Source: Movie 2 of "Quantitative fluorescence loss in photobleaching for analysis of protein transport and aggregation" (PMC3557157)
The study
The authors develop image-analysis methods for fluorescence loss in photobleaching (FLIP), in which one small region of a living cell is bleached again and again while the whole field is imaged at low laser power between bleaches. They fit decay curves to the intensity at every pixel.

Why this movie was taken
It is raw data for testing the pixel-wise fit. McArdle RH7777 (rat hepatoma) cells express eGFP, a small protein with no nuclear targeting sequence, in cytoplasm and nucleus. The white circle (30 pixels across) marks the bleached region, placed in the cytoplasm of one cell; part of a neighbouring cell that is not targeted is at upper left. Single panel, confocal, 35 °C. Colour shows eGFP intensity, apparently with the Fire scale (black/dark blue low, yellow/white high). One frame per 2.6 s, 150 frames; clock printed in seconds. No scale bar; a pixel is typically 0.055 µm, so the field is probably about 15 µm wide. The nucleus is not labelled.

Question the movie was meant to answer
How does eGFP fluorescence change over time in different parts of the cell during repeated local bleaching?

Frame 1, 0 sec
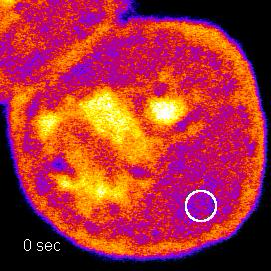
This rat hepatoma cell is filled with eGFP, a roughly 27 kDa protein with no targeting signal. In other cells such a protein diffuses across the cytoplasm within seconds and passes nuclear pores passively but more slowly, so cytoplasm and nucleus act as two pools joined by a narrow exchange route. Repeated bleaching in the circle, about 1.6 µm across, will make one cytoplasmic spot a sink. Every region that exchanges molecules with it should lose fluorescence, at a rate set by diffusion and by barriers between them. The adjoining cell, not targeted, serves as a control for bleaching by imaging itself.

At time zero the circle is only about 15% dimmer than the cytoplasm next to it. A later paper on this same recording describes the first image as taken before bleaching (PMC5780497), so this shallow dip is probably local exclusion of eGFP by organelles, not yet a bleached hole. A brighter rim under the plasma membrane is probably organelle-poor cortical cytoplasm, while the mottled interior probably holds mitochondria, ER and vesicles that exclude eGFP. The small dark spots could be vacuoles or lipid droplets. Several patches in the middle, including an elongated body and a compact spot, are about twice as bright as the interior cytoplasm. They may be eGFP-rich parts of the nucleus, cytoplasmic pockets or aggregates. No nuclear outline is clear, but the patches' rates of loss should help separate these options.

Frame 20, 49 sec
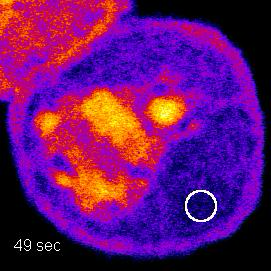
The cell is draining its cytoplasmic eGFP into the bleached spot, while a central compartment holds its own back. Loss is first clearest on the target side, by 7 s, and soon involves the whole cytoplasm. By 49 s even the far side is much dimmer, though the target side remains darkest. Diffusion therefore links the cytoplasm, with a mild gradient toward the sink. The cortical rim fades too, so its eGFP is mobile.

The central patches, and the less bright material between them, fade much less, leaving a sharp edge against the cytoplasm. This makes well-connected cytoplasmic pockets unlikely. They are probably parts of an irregular or lobed nucleus, emptying slowly through nuclear pores. The compact spot could be another lobe, but slowly exchanging aggregates are not excluded.

The neighbour stays nearly as bright, right up to the contact, so imaging alone bleaches little and eGFP does not detectably cross between cells; gap junctions generally pass only molecules of about 1 kDa.

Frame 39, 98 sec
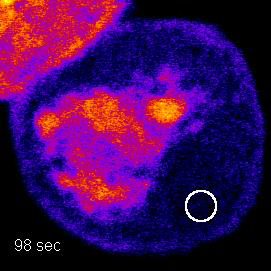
The nucleus-like compartment is now visibly losing eGFP, while the cytoplasm is almost drained. About 10% of the starting signal is left near the target and about 18% on the far side. The difference is small in absolute terms, but relative to what remains the gradient toward the bleach spot persists, as expected while the spot keeps drawing molecules in. The cortical rim keeps only slightly more of its signal than the interior beside it, as expected if it is organelle-poor cytoplasm sharing the same mobile pool.

The central patches and the material between them have dimmed almost in step, most to about 55–60% of their start, yet the edge against the cytoplasm persists. They therefore still behave like one compartment whose parts began with different eGFP levels, including the material linking the compact spot to the elongated body. With diffusion across the cytoplasm this fast, exit through the boundary, probably nuclear pores, is likely the slow step. The elongated patch loses most at its end nearer the bleached side, hinting at incomplete mixing inside or a thinner edge there.

The compact spot fades least, to about two thirds, but does fade, so its eGFP is not fully immobile: a slower lobe or domain, or a slowly exchanging aggregate, remains possible. Faint pockets beside it also retain eGFP and now stand out. The neighbour stays bright, so this loss comes from the bleached spot.

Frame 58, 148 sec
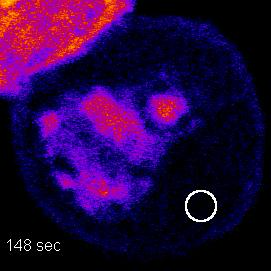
The nucleus-like compartment now empties faster, and differences appear inside it. It lost about 0.6% of its remaining signal per second during the first 75 s, but loses about 1.3% per second once the cytoplasm is nearly dark. This is expected at a slow boundary: while the cytoplasm still held eGFP, some returned and masked the loss, and now exit is almost one-way. A subtracted black level may add to the apparent acceleration. A model of this same recording also finds rising loss rates in the region it takes as the nucleus, and attributes them to the nuclear envelope plus hindered diffusion and eGFP-preferring nuclear domains (PMC5780497).

Until about 110 s the material between the bright patches kept pace with them; since then it has fallen faster, to about 30% of its start against about 40% for the patches. The dim gap between compact spot and elongated body was there from the outset but has deepened, so the patches stand out individually. Thin nucleus overlapping cytoplasm should instead have lost an early share with the cytoplasm. Domains that favour or hold eGFP differently, within one nucleus, are therefore more likely, though poorly connected lobes are not excluded.

The compact spot, still the brightest, has kept about the same fraction as the elongated body, which argues against a wholly immobile aggregate. The faint pockets beside it have almost emptied, and the cytoplasm and cortical rim are nearly dark, leaving little sign of an immobile cytoplasmic fraction. The neighbour has dimmed only slightly.

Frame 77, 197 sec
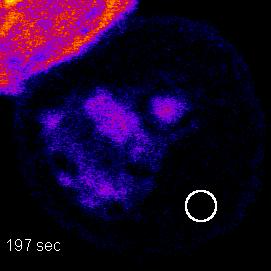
All the retained eGFP pools keep draining without any reaching a visible plateau, so none looks like a permanently trapped fraction. The elongated body keeps its outline but does not empty evenly: its middle holds nearly 30% of its starting signal, its far end slightly less, and its end nearest the bleached side only about 10%. A limiting boundary, probably nuclear pores, still explains the slow loss, but eGFP inside does not behave as one perfectly mixed pool. The emptier end could be a thinner edge or a domain that holds eGFP less well; it looks briefly like a separate fainter patch in this frame, but not in the frames just before.

The far-side patches fade steadily too, to about a fifth, and the material between them is close to dark. The compact spot loses its brightest core but remains slightly brighter than the elongated body. This needs no slower exchange: both hold about a quarter of their start, and the spot began about 10% brighter. It had led by about 30% near 100 s, so its lead has shrunk.

The cytoplasm and cortical rim are almost empty, so eGFP leaving the pools is apparently bleached faster than it can accumulate there. The neighbour barely changes.

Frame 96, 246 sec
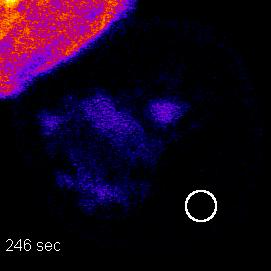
The remaining eGFP pools continue to empty into a cytoplasm that now holds almost none, so exchange is effectively one-way. Each pool should then lose a roughly constant fraction of its content per unit time. The compartment as a whole does so approximately, losing about 1.3–1.8% of its remaining signal per second, without a sudden drop or plateau. The faintest levels are too sensitive to a subtracted black level for a more exact rate.

The elongated body dims along its length, its bleached-side end merging into diffuse faint material, and the far-side patches become faint. The compact spot stands out more clearly than at 197 s, at about 1.3 times the body's brightness. The same lead was present near 98 s and shrank in between, so the contrast rises and falls instead of widening steadily. Slower exchange in the spot, through fewer pores or reversible binding, is possible, but a slight change in which part of spot and body lies in the optical section would do the same. The dark gap between them persists.

The cortical rim is barely detectable, and the neighbour remains bright, so loss still depends on the bleached spot.

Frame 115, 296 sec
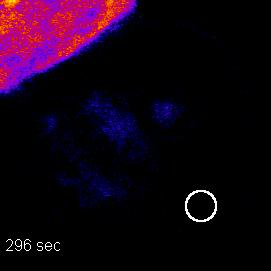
The last eGFP pools are approaching the detection floor, and the compact spot has, for now, lost its lead. It was clearly brighter than the elongated body until about 270 s, but by 288–296 s the two are about equally faint. Because its lead has already shrunk and recovered once, this is better explained by a small change in focus or shape than by a change in exchange. The spot's bright centre has also shifted by a fraction of a micrometre since 197 s. Both hold less than a tenth of their start, so tightly held eGFP in the spot is unlikely, although weak, reversible binding remains possible.

The elongated body now keeps most signal in its middle, while its ends and the far-side patches fade. Thinner ends with more boundary per volume would probably empty sooner, but a small shape or focus change could look similar. No pool shows a stable remainder, though the darkest part of the scale could hide a small one.

The neighbour remains bright while its edge draws back by less than 0.1 µm, so this cell's loss still reflects bleaching at the spot.

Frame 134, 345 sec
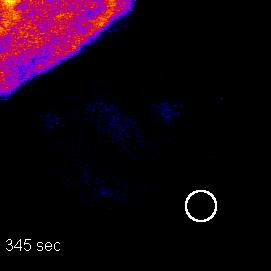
The last eGFP pools keep leaking into the drained cytoplasm, and nothing new limits their loss. The elongated body, the compact spot and both far-side patches all dim gradually in place, without a step or a plateau. The compact spot has regained a modest lead, about 1.2–1.3 times the body's brightness since about 325 s and in the same direction in nearly every frame, so its equality with the body around 290–320 s was temporary. A passing change in focus or shape fits that better than a lasting change in exchange. The spot itself keeps fading and holds only about 3% of its start, so a large tightly bound fraction there remains unlikely.

A similar slow step, probably passage through nuclear pores, could empty all these pools, though the nucleus is unlabelled. So little signal remains that black level strongly affects such comparisons. The far-side patches are fainter than both spot and body, and the bright core within the larger one here is no bigger than frame-to-frame flicker.

The neighbour is still bright right up to the contact after nearly six minutes, which continues to rule out imaging alone as the main cause of the loss. Its edge has crept back slowly, by only about 0.1 µm since 148 s, too little to affect this.

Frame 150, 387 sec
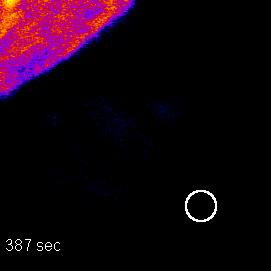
The targeted cell has now lost nearly all its detectable eGFP, and its last pools fade without a visible plateau. The elongated body, the compact spot and the smaller far-side patch are barely detectable, and the larger far-side patch is almost gone. The compact spot stays slightly the brightest to the end. Weak retention of eGFP there would fit, but so would its brighter start, focus, or a black level that exaggerates small differences.

Over the whole movie, eGFP leaves in two broad stages: the cytoplasm is half drained by about 40 s and mostly empty by about 100 s, while the central compartment takes about 110 s to halve and several minutes to empty. This fits fast cytoplasmic diffusion to the bleach spot, with slower exit from the central compartment, probably through nuclear pores. Modelling of this same recording treats that compartment as the nucleus and reproduces the delay with a semipermeable nuclear membrane plus hindered diffusion inside (PMC5780497). The nucleus carries no independent label, so this remains an inference from kinetics. Any large, permanently immobile fraction is unlikely, though a small one could sit below detection.

The neighbour stays bright up to the contact, so repeated imaging explains little of this loss, and there is still no sign of eGFP passing between the cells.

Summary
EGFP behaves as a mobile protein shared between rapidly connected cytoplasm and a slower central compartment, while repeated bleaching makes one cytoplasmic spot a sink. At 0 s eGFP fills the cell, brightest in the central patches and raised beneath the membrane. Loss begins on the target side by 7 s and is strong in the far cytoplasm by 49 s. By 98 s the cytoplasm is almost drained, while most of the central compartment still holds 55–60% of its signal behind a sharp edge. Its parts fade nearly in step until about 110 s; then the intervening material falls faster, so by 148–197 s the elongated body, compact spot and far-side patches are distinct. These near the detection floor at 296 s and are barely visible at 387 s, without a clear plateau.

Cytoplasmic signal halves in about 40 s and the central compartment's in about 110 s. Fast cytoplasmic diffusion with slower escape, probably through nuclear pores, explains this. A model of the same recording takes the compartment as the nucleus and estimates an envelope permeability near 0.11 µm/s (PMC5780497), but no independent nuclear label was used. The neighbour stays bright, so imaging alone causes little of the loss.

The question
EGFP falls throughout the targeted cell, but on different timescales. Cytoplasm near the target fades first, distant cytoplasm and the cortical rim follow, and the central compartment fades over several minutes. Its fractional loss speeds up, from about 0.6% per second in the first 75 s to about 1.3% per second after 115 s, as expected when return from the cytoplasm stops. Frames at 49 and 98 s show the cytoplasm–centre difference; 148 and 197 s show differences inside the centre; 296 and 387 s show near-complete loss. The bright neighbour is the control throughout.

The movie answers the question clearly for the order of loss and partly for its causes. It does not independently identify the nucleus, give exact rates at low signal, where a subtracted black level matters, or exclude a small immobile remainder below detection.

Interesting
First, the central compartment fades as one until about 110 s, then unevenly. Nuclear domains that favour or hinder eGFP differently could explain this, and the published model of this recording invokes them; separate lobes are less likely. I am confident of the unequal fading, less so of the cause. A DNA dye, a nuclear-envelope marker and z-stacks would test it; bleaching one patch would show whether the others are connected.

Second, the compact spot's lead over the elongated body rises and falls: about 10% at the start, 30% near 98 s, 13–17% at 181–205 s, 30% at 207–270 s, none at 285–320 s, then a lead again to the end. Small shape or focus changes probably contribute; confidence in slower exchange or binding there is low. Local FRAP and z-stacks, plus FLIP of an inert fluorescent tracer, could separate these.

Third, the cortical rim starts about 1.5 times brighter than the interior and drains only slightly more slowly. It probably contains mobile eGFP in organelle-poor cytoplasm, with moderate confidence, although cell thickness could contribute. Organelle and actin markers, with a volume tracer, would test this.

